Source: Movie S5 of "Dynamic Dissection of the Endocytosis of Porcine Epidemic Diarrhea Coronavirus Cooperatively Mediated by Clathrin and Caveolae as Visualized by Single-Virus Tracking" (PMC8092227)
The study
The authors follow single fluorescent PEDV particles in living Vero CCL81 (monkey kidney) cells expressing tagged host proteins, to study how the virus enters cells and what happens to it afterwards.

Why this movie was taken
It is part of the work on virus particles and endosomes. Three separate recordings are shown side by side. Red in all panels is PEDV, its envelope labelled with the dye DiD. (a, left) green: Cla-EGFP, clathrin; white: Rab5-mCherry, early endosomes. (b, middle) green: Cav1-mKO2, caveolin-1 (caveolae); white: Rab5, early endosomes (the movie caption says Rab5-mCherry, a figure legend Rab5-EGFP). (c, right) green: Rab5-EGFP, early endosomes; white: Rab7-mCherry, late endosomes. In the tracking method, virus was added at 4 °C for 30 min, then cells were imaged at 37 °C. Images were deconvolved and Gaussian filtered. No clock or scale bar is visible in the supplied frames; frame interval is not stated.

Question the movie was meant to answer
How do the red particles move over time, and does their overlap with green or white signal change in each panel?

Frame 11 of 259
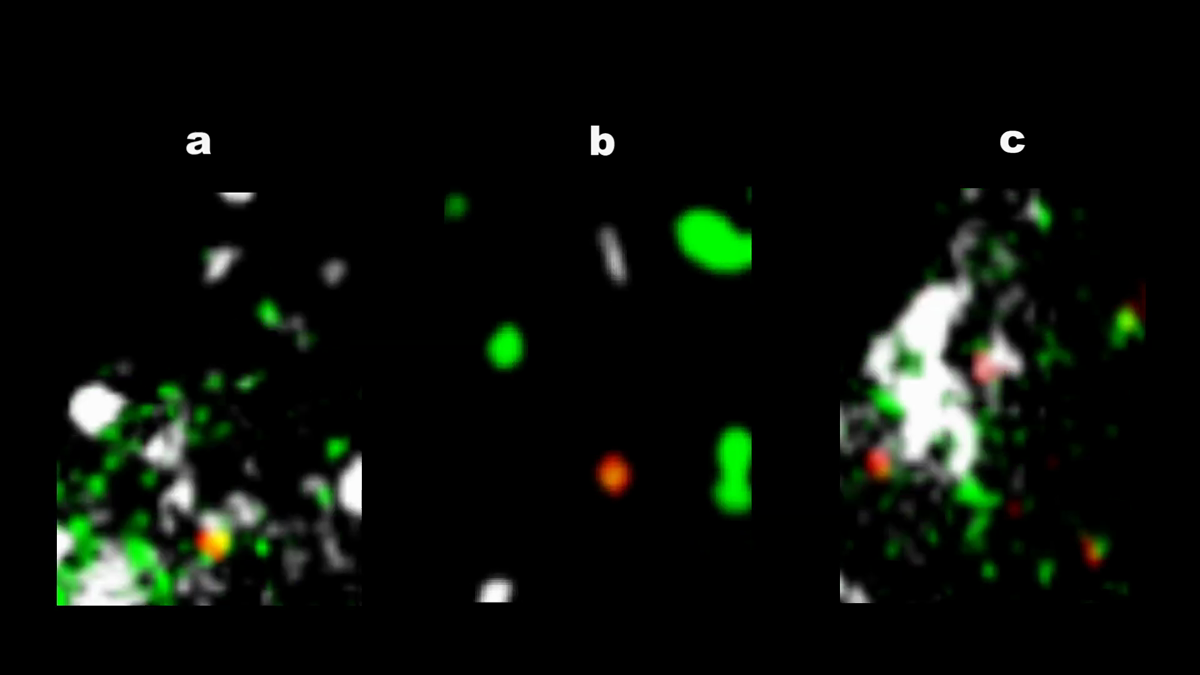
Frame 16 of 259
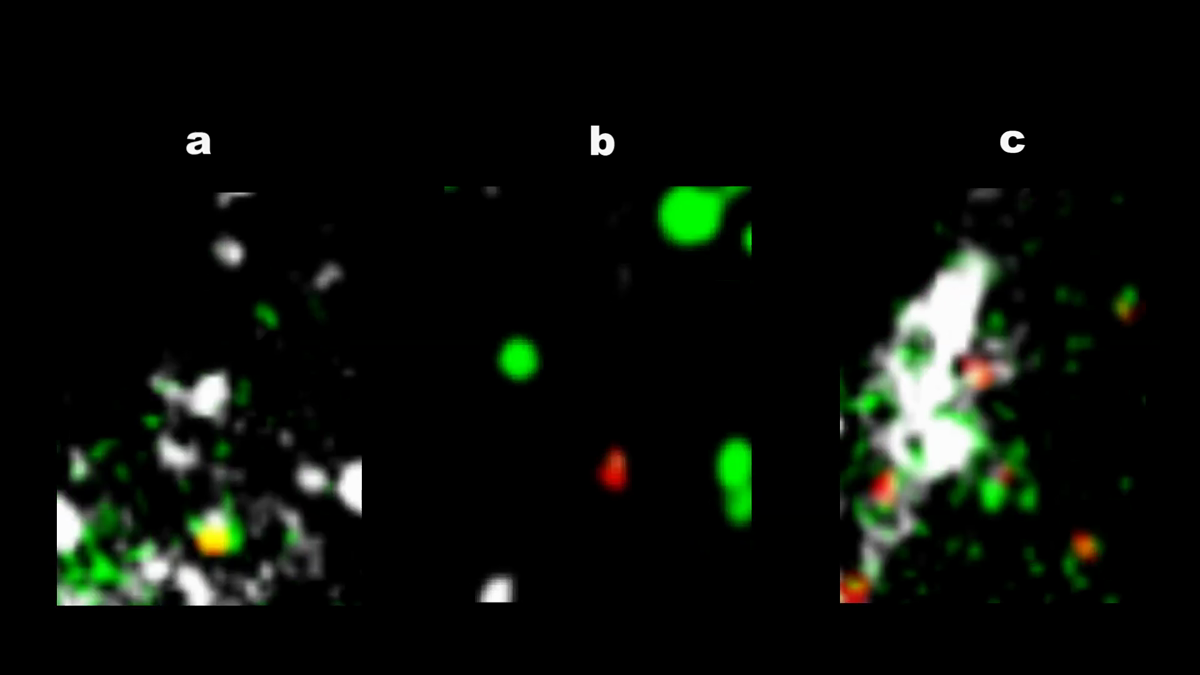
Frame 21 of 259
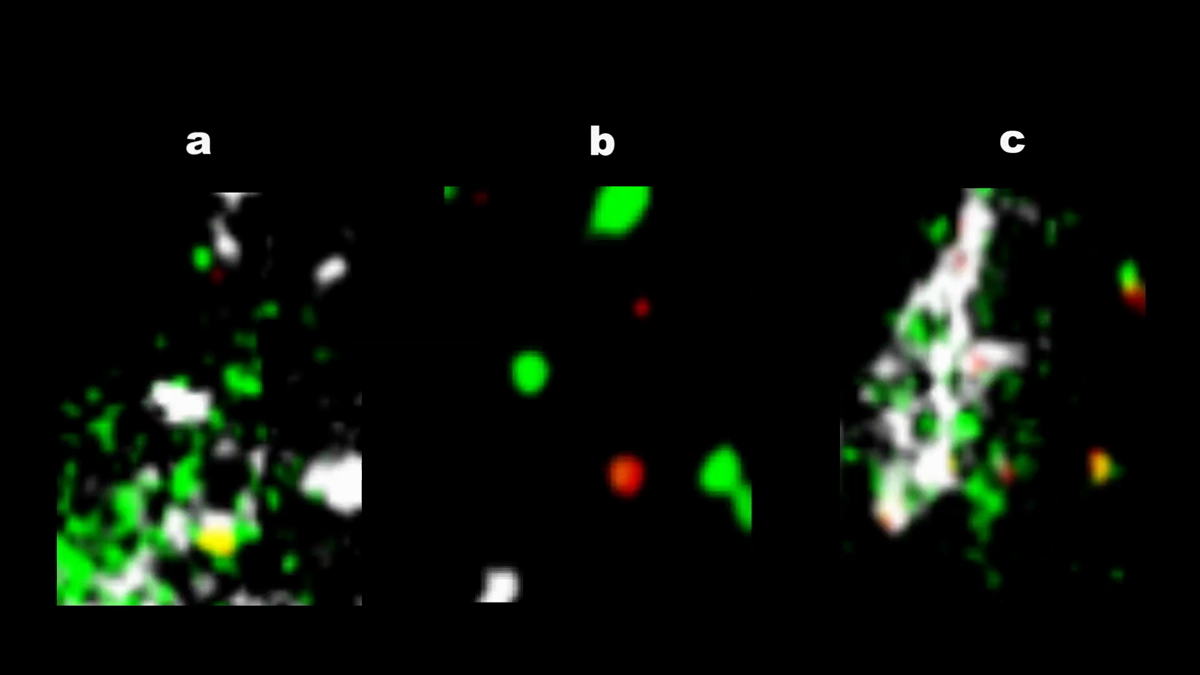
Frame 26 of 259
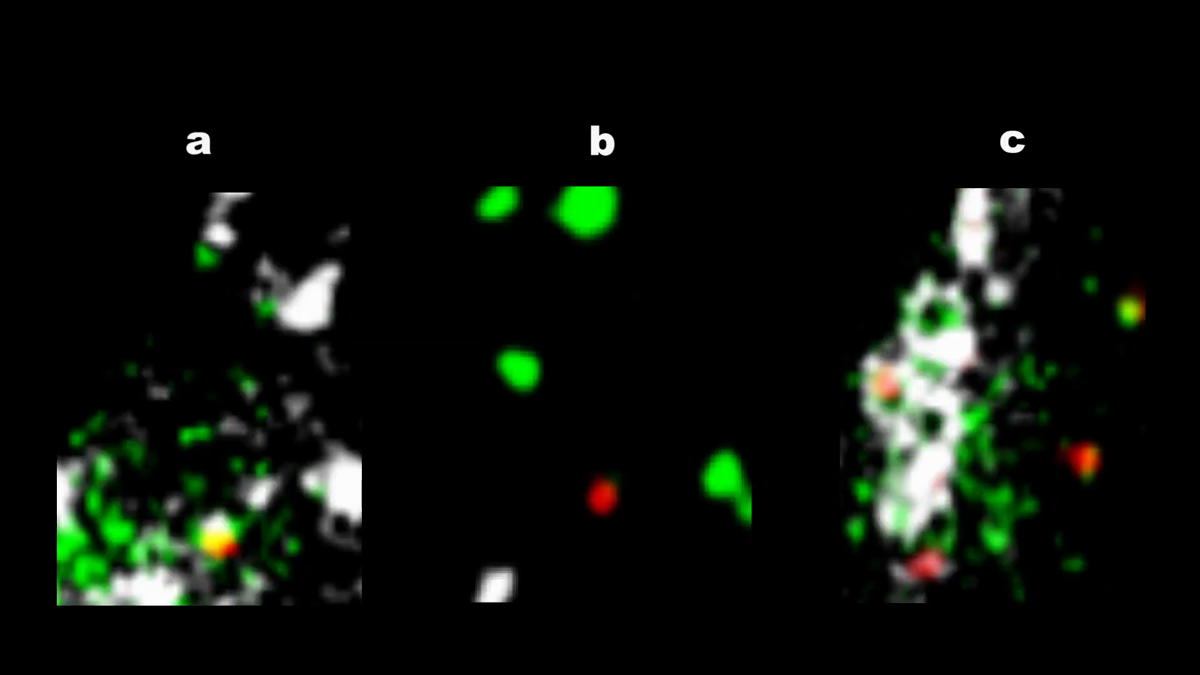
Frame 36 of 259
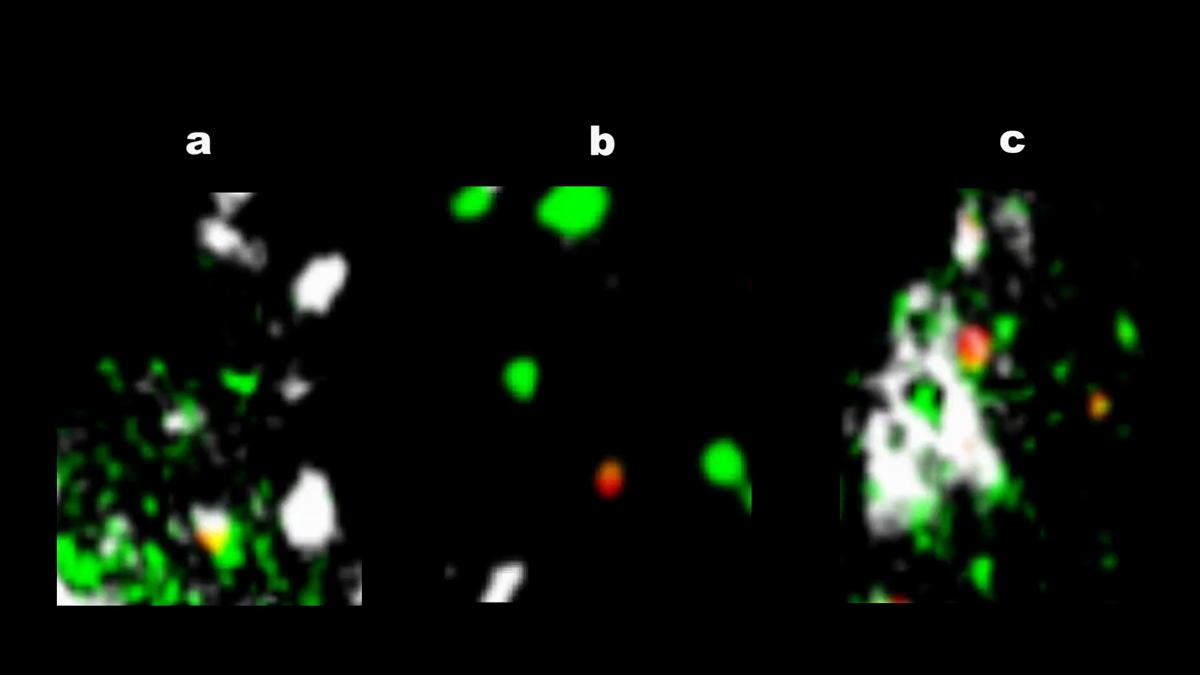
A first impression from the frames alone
Rab5 and clathrin sit on opposite sides of the parked virus, and the former Rab5 side stays clathrin-poor after Rab5 leaves. Seen: Rab5 caps one side of the virus from about 11 to 52 while clathrin covers the rest. After the cap goes (about 61-71), the virus edge on that same side is repeatedly bare of clathrin (71, 76, 88, 91, 103, 132, 146, 156), while clathrin remains on the opposite side. The bare edge was elsewhere at 26 and 36, so a constant channel offset is not a full explanation. Inference: the virus may occupy a polarised structure, such as an endosome with a clathrin patch on one side and a Rab5 domain on the other, or a pit whose neck faces one way. The notes describe overlap fluctuations but not this lasting asymmetry.

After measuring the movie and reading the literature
Rab5 beside virus real; opposite-side clathrin not shown
In one virus, a spot of the early-endosome marker Rab5 sits about a third of a micrometre to one side for about half a minute, but clathrin is not measurably on the opposite side then, and the small lopsidedness of clathrin afterwards is below resolution and has not been separated from neighbouring clathrin or channel misalignment.

The question was whether the parked virus in panel a carries Rab5 on one side and clathrin on the other, and whether the Rab5 side stays poor in clathrin after Rab5 leaves. Everything here is one virus; no other supplied movie combines the three labels. Raw channels, bead registration and a virus-free null were not available or not run, so what is measured is position, not cause.

Panel a has 52 distinct images, about 2.9 s apart. Rab5 is truly there: in 11 of 11 images from frame 11 to 61 a white spot lies above the virus, at bearing 101 degrees, and it is gone at 66. Its centre is about 330 nm from the virus centre, an adjacent spot as much as a cap. The source paper's Rab5 trace already shows this early rise, though not its side.

Clathrin is not shown to be opposite. Its offset is indistinguishable from zero and its angle to Rab5 averages 84 degrees, scattered from 9 to 152. Clathrin is lower under the Rab5 spot than at the mirror point (p = 0.08), but white overlay forces this: the virus's own red is notched there too.

After Rab5 leaves, clathrin is shifted about 100 nm down and left. The shift points toward the surrounding clathrin in 17 of 19 images and away from the former Rab5 side in 14 of 19; these overlap within error. The cited images exaggerate the downward part (6.9 against 1.7 pixels) but not the leftward part. By frames 161-211 the component away from the Rab5 side is gone, while that toward the clathrin field remains, so the asymmetry is not a lasting mark of the Rab5 side.

Comparable offsets occur without Rab5: all five other clathrin recordings measured show one, and Movie S1a and b match the relative size here. Their directions differ from panel a, and they could be biology, so they show only that such offsets are ordinary. The Methods describe no bead registration. Constant misregistration alone fails, because the bearing in panel a changes.

My inference, about 65%, is a clathrin spot beside a passing Rab5 structure, with asymmetry from overlay, partial image selection, neighbouring clathrin and perhaps misregistration. A polarised endosome or one-sided pit is not excluded, but not needed. The nearest opened work, dengue tracking, has the same clathrin-then-Rab5 sequence without sides; partial viral coats and endosomal clathrin domains are already known.

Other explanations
(a) Polarised endosome with separate clathrin and Rab5 domains: about 10%. For: steady Rab5 bearing; later clathrin deficit includes that side (14 of 19); clathrin 52 versus 117 at spot and mirror (p 0.08). Against: no clathrin polarity by bearing while Rab5 is present; no shared membrane shown at 330 nm separation and about 500 nm blur; Rab5 and virus do not clearly co-move (r -0.04 in x, 0.45 in y, n = 11).
(b) One-sided pit neck or partial coat: about 8%. For: partial coats on VSV pits. Against: a 100 nm shift is confounded by the gradient and cannot give coat shape.
(c) Constant misregistration alone: about 7%. For: S1a/S1b steady offsets, no registration described in the Methods. Against: the bearing changes between 11-61, 66-156 and 161-211. Cross-correlation gave no usable registration peak.
(d) Channel time lag with virus jitter: about 5%. Correlations with virus steps are weak (-0.32 to 0.37).
(e) None of these: about 5%.

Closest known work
Nearest opened: PMC2592694 (passages), dengue single-virus tracking: clathrin rises and disappears within seconds, virus then goes to Rab5 endosomes; same sequence, but no clathrin-versus-Rab5 side measured. PMC2667253 (passages): VSV enters in partly clathrin-coated vesicles; same idea of incomplete coat, stronger evidence, not about Rab5 in the passages read. PMC10868400 (passages): clathrin/ESCRT-0 microdomains on endosomes, citing flat endosomal clathrin lattices; same proposed structure, no virus. PMC4327388 (not opened, abstract start only): ESCRT-0 position against EEA1. What is left as new: only a Rab5 spot beside one clathrin-positive PEDV for 11 images, whose time course the source already plots.

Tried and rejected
Small-disc centroids were biased by saturation, so censored Gaussian fits were used. The white fit hit its 15 px bound, so Rab5 was re-measured by local centroid; that window was centred above the virus, but the averaged image shows the spot independently. Rab5-clathrin cross-correlation gave no registration peak. Tracking in other movies failed on wrong seeds and was redone: S1a uses 12 of 28 images, S3a 13 of 37, S3b 24 of 55, S4a 41 of 144, S1b 172 of 176; S4a/S3a/S3b offsets (median 11-12 px) probably include neighbouring clathrin. Rab5 offsets in panels b and c were scattered (p 0.12, 0.34; n = 20, 8), so they do not show that a steady one-sided Rab5 is common. The count of local clathrin maxima with Rab5 within about 20 px per axis (160 of 238) may count one saturated spot several times and does not test persistence, so I no longer rest on it.

